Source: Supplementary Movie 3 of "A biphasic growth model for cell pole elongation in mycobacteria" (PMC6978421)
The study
The authors use time-lapse atomic force and optical microscopy to measure how each pole of single mycobacterial cells elongates between birth and division, and follow Wag31 (DivIVa), a protein known to bind preferentially at cell poles and to act as a scaffold for enzymes that build the cell wall.

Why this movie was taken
To tell protein present at the time of a light pulse from protein made or matured later. Live Mycobacterium smegmatis express Wag31 fused to Dendra2, which emits green until a UV pulse (500 ms in the methods) irreversibly converts it to red. Phase contrast (grey) is overlaid with green (non-converted) and red (photo-converted) fluorescence. Single panel; the label "RG" probably means red and green channels. The printed clock runs from 0.0 to 13.7 h; scale bar 10 µm. The time of the UV pulse and the frame interval are not stated for this movie. Optical time-lapses were generally made at 37 °C in a microfluidic device with flowing medium.

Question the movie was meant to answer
Where are the photo-converted and non-converted Wag31-Dendra2 signals as the cells grow and divide, and how do they change over time?

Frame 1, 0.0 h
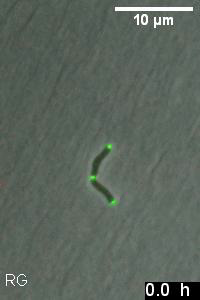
Mycobacteria build new wall near their poles rather than along their sides. Wag31 assembles on the strongly curved membrane at each cell end and scaffolds the enzymes that make peptidoglycan and the outer envelope layers. Every division creates two new poles at the septum, so each daughter inherits one old pole, which already has a growth machinery, and one new pole that must establish its own. Whether the Wag31 at a pole stays there or is replaced cannot be told from ordinary fluorescence. Dendra2 gives the protein an age mark: a UV pulse permanently converts the molecules mature at that moment, while those made or matured later report as non-converted.

Here, a pair of rods, one about 5 µm long and the other about 4 µm, meets at a sharp bend. They are probably sisters at or just after division, since mycobacterial sisters often snap into a V when the wall at the septum breaks, although the frame cannot show whether they have fully separated. Non-converted Wag31 is concentrated at both outer, presumably old, poles and at the junction, where the two new poles would lie too close together to resolve. No photo-converted signal is evident in the cells, so this is probably before the pulse, and essentially all visible Wag31 is still unmarked.

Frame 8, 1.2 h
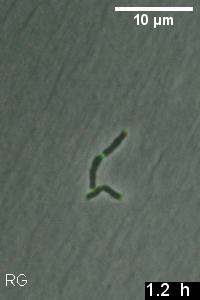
The upper rod goes on to septation while the pair comes apart at its junction. By 0.8–1.0 h the upper rod's lower end has parted from the lower rod's tip, which supports my reading of sisters finishing a division. A mid-cell band so soon does not contradict it: in the study's Wag31-GFP movie, sisters also gain bands around the time they separate. Here the upper rod lengthens from about 4.9 to 8.3 µm, and a narrow Wag31 band marks its middle from about 0.5 h, where two new poles are probably forming. That pace is about twice that of the Wag31-GFP cell, which takes some 3.5 h to double, so either growth is unusually fast or the early clock understates time. The lower rod lengthens from about 4 to 5 µm by 0.8 h, then bends sharply by 1.0 h. No band preceded the bend, so V-snapping over a septum and simple buckling both remain possible.

Non-converted Wag31 at the original poles falls by roughly 60–75% by 0.7 h. Elongation of about a quarter is too little to dilute it so far, and Wag31-GFP poles stay bright through septation, so bleaching by imaging is likelier than loss of the protein. A weak photo-converted signal flickers at the outer poles from 0.5 h, fitting the slow conversion that imaging light causes in Bacillus DivIVA-Dendra2 [PMC3927310]. The septal band is mainly non-converted, consistent with recruitment of newer protein, but unconverted older molecules are not excluded.

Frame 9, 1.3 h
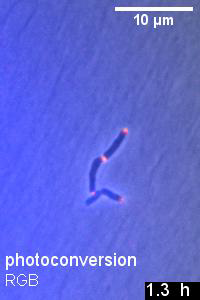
The UV pulse now marks the Wag31 already in place. In Dendra2, violet or UV light breaks the protein backbone beside the chromophore and extends its conjugation, an irreversible change that needs no synthesis or movement of protein. That explains why photo-converted Wag31 appears within 0.1 h at sites that already held it, while the rods change little in length: the upper rod's outer pole, its septum, its junction with the lower rod, and the lower rod's far pole. The lower rod's bend and nearer outer end show little, so those sites probably carried less Wag31.

The jump far exceeds the weak flicker seen before the pulse, so conversion by imaging light had touched only a small part of the pool, and most of the earlier fall in non-converted signal was probably bleaching.

The septal Wag31 is now marked too, so both new poles there could inherit old protein. Residual unconverted Wag31 cannot be judged under the added blue signal.

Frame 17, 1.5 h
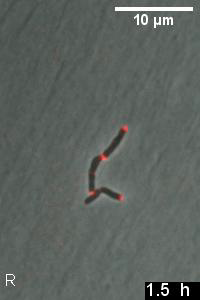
Photo-converted Wag31 stays where it was marked. The upper rod's outer pole and septum, the junction and the lower rod's far pole all remain strongly labelled, with no obvious spread along the side walls. This fits stable polar scaffolds, but 0.2 h is short, and the pulse probably converted cytoplasmic molecules too, so exchange of marked protein between pole and cytoplasm would look the same.

With the blue light gone, a faint spot is visible midway along the lower half of the upper rod, and an even fainter one in its upper half. They might be small Wag31 clusters at future division sites, but they need to persist. The lower rod's bend and its tip near the junction still have little label, hardly above that along its side walls, so that tip probably carried little Wag31 when the pulse came.

The rods lengthen only slightly. The label now reads "R", so non-converted Wag31 is probably not displayed, and its absence here does not show complete conversion.

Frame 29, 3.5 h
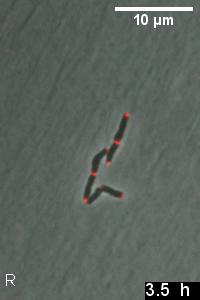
The upper pair finishes separating while both daughters prepare to divide again, and they furnish the new division sites partly with old Wag31. By 2.8 h their new poles have come apart and begun to slide past each other. The lower daughter's faint mid-cell spot persists and becomes a band by about 2.3–2.5 h, supporting a future septum; its sister's strengthens from 1.8–2.2 h. Between 1.5 and 3.5 h the marked signal rises about threefold at one site and fivefold at the other, while each new pole left by the finished septum keeps less than half of the septum's signal.

Because proteins made after the pulse should be unconverted, this growth means that marked Wag31 moves in from the old septum, the poles, the cytoplasm or several of these. Bacillus DivIVA-Dendra2 likewise redistributes from pole to new septum, with no stray conversion when only the converted form was imaged [PMC3927310]; that control is missing here. This weakens my stable-scaffold reading: Wag31 persists at the outer poles, but part of the old pool is evidently mobile.

Both daughters lengthen by roughly 45%, to about 7 µm. The lower V-shaped pair barely grows and forms no mid-cell bands, so its cells probably lag or are impaired. At the separated new poles, the upper daughter's tip is clearly labelled, its sister's only weakly.

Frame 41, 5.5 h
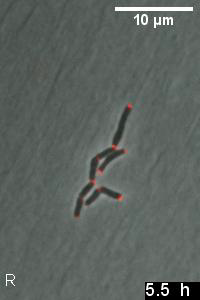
Both dividing daughters complete another round, so Wag31 marked 4 h earlier passes to both sides of the new divisions. At the upper daughter's septum, the single band resolves into two spots by 5.2 h. By 5.5 h the lower of its two cells has swung aside, carrying a labelled new pole, while signal remains where its sister's new pole touches the neighbouring cell. The other septum has kinked, so its cells have probably divided too.

These four cells have lengthened by roughly a third to a half, yet their outer poles keep their label. Two cells also gain weak mid-cell spots, one detectable from about 4.8 h, the other only at 5.5 h. They probably mark recruitment of old Wag31 to future septa, although both lie at bends.

The V-shaped pair still barely grows and keeps its bright far pole. Its nearer tip parts from the neighbour and proves almost unlabelled, so the junction label belonged mainly to the neighbour's old pole.

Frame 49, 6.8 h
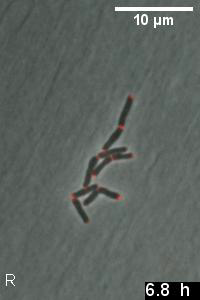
Another generation of septa recruits old Wag31, now 5.5 h after the pulse. The uppermost cell lengthens from about 5.6 to 7.7 µm and gains a photo-converted band near mid-cell from 6.0 h, which then triples in brightness. Over the same interval its outer pole loses more than half its signal, while the pole of the non-growing V-shaped pair loses much less under the same light. Transfer from old pole to septum would explain both changes, though supply from cytoplasm is not excluded. The cell that swung aside gains a weaker mid-cell spot. Other outer poles stay labelled, so they have not given up their whole stock.

Both spots I doubted at 5.5 h persist. The lowest dividing cell folds from a slight bend to about a right angle at its spot, mostly by 6.3 h, which suggests wall rupture at a septum. The other cell's arms look offset at its spot, so it may also be dividing.

Neighbouring tips slide past one another, confirming the earlier divisions. One lengthening arm exposes an almost unlabelled tip, so growth there probably relies on unmarked Wag31. The V-shaped pair remains stalled yet brightly labelled.

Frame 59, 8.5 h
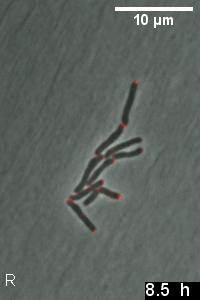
The dividing lineages are now mainly growing: most of their cells lengthen by about 40–50% in 1.7 h, many to roughly 4.5–5 µm, without a convincing new mid-cell band. Since earlier bands appeared in somewhat longer cells, they are probably between birth and their next septation, so this does not yet show that old Wag31 has stopped reaching septa.

The offset cell now has two distinct, labelled ends with a gap between them, supporting division there. The cell that had swung aside also opens at its mid-cell spot by about 7.5 h, leaving two labelled new poles. The uppermost cell's halves bend more at their bright septum, but its two new poles are unresolved.

Marked Wag31 remains at the uppermost outer pole, 7 h after the pulse, at about a third of its starting signal. Poles in growing cells are now unequal: two neighbouring cells extend side by side, one with a clearly labelled tip, the other with almost none, so its tip probably contains mainly unmarked Wag31.

The V-shaped pair neither grows nor divides, and its far pole keeps about 70% of its signal under the same illumination. Bleaching therefore explains only a small part of the loss elsewhere. Growth, partitioning and exchange probably explain the rest, although slow Wag31 exchange in impaired cells would also preserve that pole.

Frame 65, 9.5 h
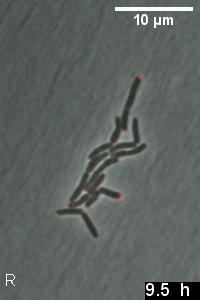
The dividing lineages go through another burst of cytokinesis, now at septa carrying little marked Wag31. Three cells fold sharply near mid-cell: the uppermost septum's lower daughter and the cell with the almost unlabelled tip by 8.7 h, then the lowest cell between about 8.9 and 9.2 h. Such abrupt folds probably reflect wall rupture over a completed septum, though separation is not resolved in all three. This corrects my 8.5 h note: these cells were probably already septating, with bands too weak to notice.

Those septa presumably rely on Wag31 made after the pulse, which this display hides. Weak traces at some folds suggest that the inherited old pool is diluted rather than gone.

Earlier divisions open too. The fold that the lowest lineage formed by 6.3 h parts between 8.7 and 9.0 h: its outer cell swings away, and the bright spot shared by the touching poles gives way to two much weaker tips. At the uppermost septum, the new poles part and slide past each other by 8.7 h. The upper daughter lengthens from about 5.5 to 7 µm and gains a faint mid-cell spot by 9.5 h, while its outer pole flickers around half its starting signal. The V-shaped pair remains stalled, its far pole still strongly labelled.

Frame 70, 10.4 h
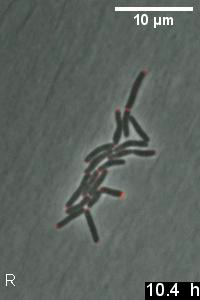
The dividing lineages complete more divisions, and how much old Wag31 reaches each septum appears to depend on the lineage. The uppermost cell lengthens from about 7 to 8.6 µm, and its faint mid-cell spot persists and ends clearly labelled, 9 h after the pulse, at roughly half the brightness of this lineage's previous septum. Its old pole fades over the same hour from about half to a fifth of its starting signal, so that pole may supply the septum, though cytoplasmic Wag31 could too, and signal varies between frames. The site lies off-centre and now bends slightly, so it should give unequal daughters, though separation is unresolved.

Two other cells kink abruptly by 9.7 h, probably at completed septa: a long curved one, whose halves then slide apart with weak label at the break, and the labelled-tip cell beside the folded pair, whose outer half swings outward. The lowest folded pair closes further, leaving two weakly labelled new poles, while its arms lengthen to about 4 µm. This supports my reading of that fold as a division.

The stalled V-shaped pair still retains its bright far pole.

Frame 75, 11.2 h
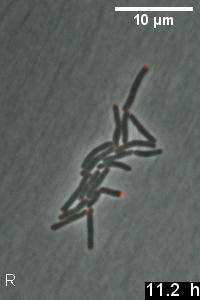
The dividing lineages are mainly growing again: several well-resolved cells lengthen by about 15–35% in 0.8 h, with no convincing new mid-cell band. The clearest growth comes from the lower half of the uppermost cell, which extends steadily from about 3.3 to 4.5 µm, while the upper half, which owns the lineage's old pole, goes only from 5.4 to 5.9 µm. That old pole is now dim and flickering, mostly well below a third of its starting signal, so even the longest-inherited scaffold loses marked protein. The lower half's far tip, created at an earlier division, carried little marked Wag31 as it advanced, so its growth probably relies on newer, hidden protein. Marked Wag31 therefore reports protein age, not growth rate. The predicted inequality of the daughters is narrowing, and their separation is still unresolved.

A clear gap with weak label now separates the cells that kinked beside the folded pair, supporting that division. The lowest daughters pivot closer together. Several lineage poles are weak or fluctuating, whereas the stalled V-shaped pair keeps its bright far pole under the same light, which points to dilution by growth or exchange rather than bleaching.

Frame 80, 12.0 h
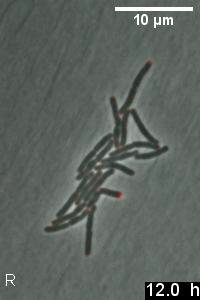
The dividing lineages are still mainly elongating, and the uppermost division is now resolved. By about 11.7 h the upper cell's new pole has moved beside its sister's, and their tips then overlap, so the two can extend independently.

The upper daughter lengthens from about 5.9 to 7.3 µm, mostly after 11.5 h, while the lower stays near 4.5 µm. My 11.2 h comment that their inequality was narrowing therefore described only a temporary trend. The upper daughter owns an old pole, which in mycobacteria typically grows faster, but which of its poles elongated cannot be assigned here. That outer pole looks dimmer as the cell grows, fitting slow loss or dilution of old Wag31, although its signal flickers.

The two lowest daughters gain about 20%, and other sisters slide past each other. A weak spot persists from 11.4 h where the right-hand folded tips touch a neighbour, but its owner is unclear. The stalled V-shaped pair keeps its bright far pole.

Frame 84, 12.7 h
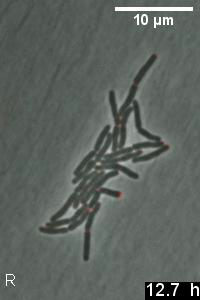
The dividing lineages return to septation, and old Wag31 still reaches some division sites about 11 h after the pulse. The uppermost cell lengthens from about 7.3 to 8.5 µm and gains a band near mid-cell, faint at 12.2 h and clear from 12.5 h. It is only about a quarter as bright as the septum this lineage made near 7 h, but it equals the old pole, which has itself faded to about an eighth of its starting signal. Marked protein probably relocated from that pole, the cytoplasm or both; stray conversion by imaging light remains possible.

The lowest cell also kinks near mid-cell by 12.7 h, with a weakly labelled spot at the bend. The upper folded arm on the right and the outermost cell on the left become notched and offset by about 12.5 h, so both have probably divided at poorly labelled septa. The long right-hand cell, by contrast, curves progressively from 12.4 h while lengthening by about 25%. It may be buckling between neighbours, or septating unlabelled.

The stalled V-shaped pair keeps its bright far pole, so marked Wag31 remains most concentrated where growth is least.

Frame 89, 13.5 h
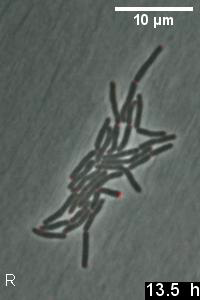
The dividing lineages resume growth while more septa open, most with little old Wag31. The clearest openings are in two cells lying side by side below the uppermost pair: between 13.2 and 13.5 h each comes apart at a weakly labelled site level with its neighbour's, and their lower halves splay. The long right-hand cell's gradual curve sharpens into a near right angle at one point, favouring unlabelled septation over the buckling I considered at 12.7 h. The lower folded arm on the right becomes notched by about 13.2 h and is then clearly offset at a weakly labelled site, so it has probably divided. An inner cell also bends abruptly between 12.9 and 13.0 h, probably as its septal wall ruptures, though separation is unresolved.

The uppermost cell's halves lengthen from about 4.3–4.6 to 5.8 µm and from about 4.4 to 5 µm. The label persists at the septum and outer pole, about 12 h after the pulse, but looks weak and flickers, the pole being near a tenth of its starting signal. The right-hand folded tips lose most of their visible label by 13.2 h as these arms lengthen, fitting dilution or exchange.

The lowest cell's outer half gains about 20%. The stalled V-shaped pair keeps its bright far pole, at about half its starting signal.

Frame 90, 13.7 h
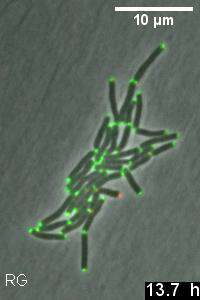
The growing lineages have rebuilt their polar machinery largely from newer Wag31. With its display restored, non-converted protein appears at nearly every pole and division site. This reveals hours of accumulation, not a 0.2 h burst; some may have escaped the pulse, but after several divisions most was probably made or matured later. Even the uppermost cell's old pole is now almost wholly non-converted in this display. Its marked signal had fallen to about a tenth, against about half at the stalled pole under the same light, so bleaching cannot account for most of the loss: much of the marked protein has probably left that pole, while the assembly persists.

The poorly marked division sites, including the sharp bends in the right-hand and lowest cells and the level pair of septa below the uppermost cells, carry clear non-converted Wag31, supporting my inference that hidden newer protein served them. A few mixed spots, as between the right-hand folded tips, probably combine old and new protein or overlapping poles.

The stalled V-shaped pair is the exception: its far pole remains mainly photo-converted. That suggests little new Wag31 was made or delivered there, so I gave too little weight to failed replenishment alongside absent growth dilution and slow exchange. The pair may be metabolically inactive or dead.

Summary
Mycobacteria elongate near their poles, where Wag31 scaffolds wall-building enzymes, and each division creates two new poles. Two rods began with non-converted Wag31 at their outer ends and junction, then parted there by 1.0 h. The upper rod formed a mid-cell band from about 0.5 h, while the lower rod grew by about a quarter, bent sharply by 1.0 h and stopped. At 1.3 h the UV pulse marked Wag31 already in place. The upper rod's descendants then grew and divided repeatedly. Faint photo-converted spots at new division sites strengthened three- to fivefold by 3.5 h, as the first septum's new poles each kept less than half its signal, so some old protein was evidently mobile, and septation passed it to new poles. Outer poles kept label for hours but lost it gradually. From about 8.7 h many septa opened with little label, although the uppermost lineage still gained a weak marked band at 12.5 h. At 13.7 h the restored display showed non-converted Wag31 at nearly every growing-lineage pole and division site. The uppermost old pole had fallen to about a tenth of its marked signal, while the stalled V-shaped pair's far pole kept about half. The polar assemblies thus persisted while their molecules were largely replaced.

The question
Photo-converted Wag31 starts at existing poles and the septum (1.3–1.5 h), persists at old poles while declining, and also reaches later division sites (3.5, 6.8, 10.4 and, weakly, 12.7 h). It becomes weak or undetectable at many poles as cells multiply. Non-converted Wag31 occupies poles and septum before the pulse and nearly all poles and division sites at 13.7 h, with a few mixed spots. The movie answers partly: both endpoints and the marked pool's path are clear, but non-converted protein is hidden between about 1.5 and 13.5 h, so its order and rate of arrival at old poles, new poles and septa are unknown. The stalled pole limits bleaching to roughly half over 12 h, so it cannot explain most of the loss in growing cells. Flicker, incomplete conversion and stray conversion still prevent a turnover rate.

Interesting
First, the V-shaped pair stopped growing yet kept its marked pole. Failed synthesis or delivery, absent growth dilution, or slow exchange could explain this. The retention is clear; the cause is uncertain. It lengthened until about 0.8 h and its arrest seems to begin near the bend, but the time left before the pulse is too short to exclude UV damage. Viability dyes, and pulse-marking cells whose growth or translation is blocked, would separate these causes.

Second, the uppermost lineage's old pole dimmed while its septa gained marked Wag31, at 5.5–6.8 h and again at 9.5–10.4 h, as if the pole were a reservoir. Bacillus DivIVA-Dendra2 moves from pole to septum in this way [PMC3927310]. I am moderately confident that old protein relocates, but not of its source, since signals flicker. Converting a single pole, with unpulsed controls for stray conversion, would test it.

Third, the uppermost division resolved by 11.7 h left daughters of about 7.3 and 4.5 µm at 12.0 h, the longer one owning the old pole. In M. smegmatis the old-pole daughter is typically larger and faster growing [PMC5871693], but off-centre septation and unequal growth may both contribute here. One pair is weak evidence; tracking wall labels and pole age across many lineages would test this.

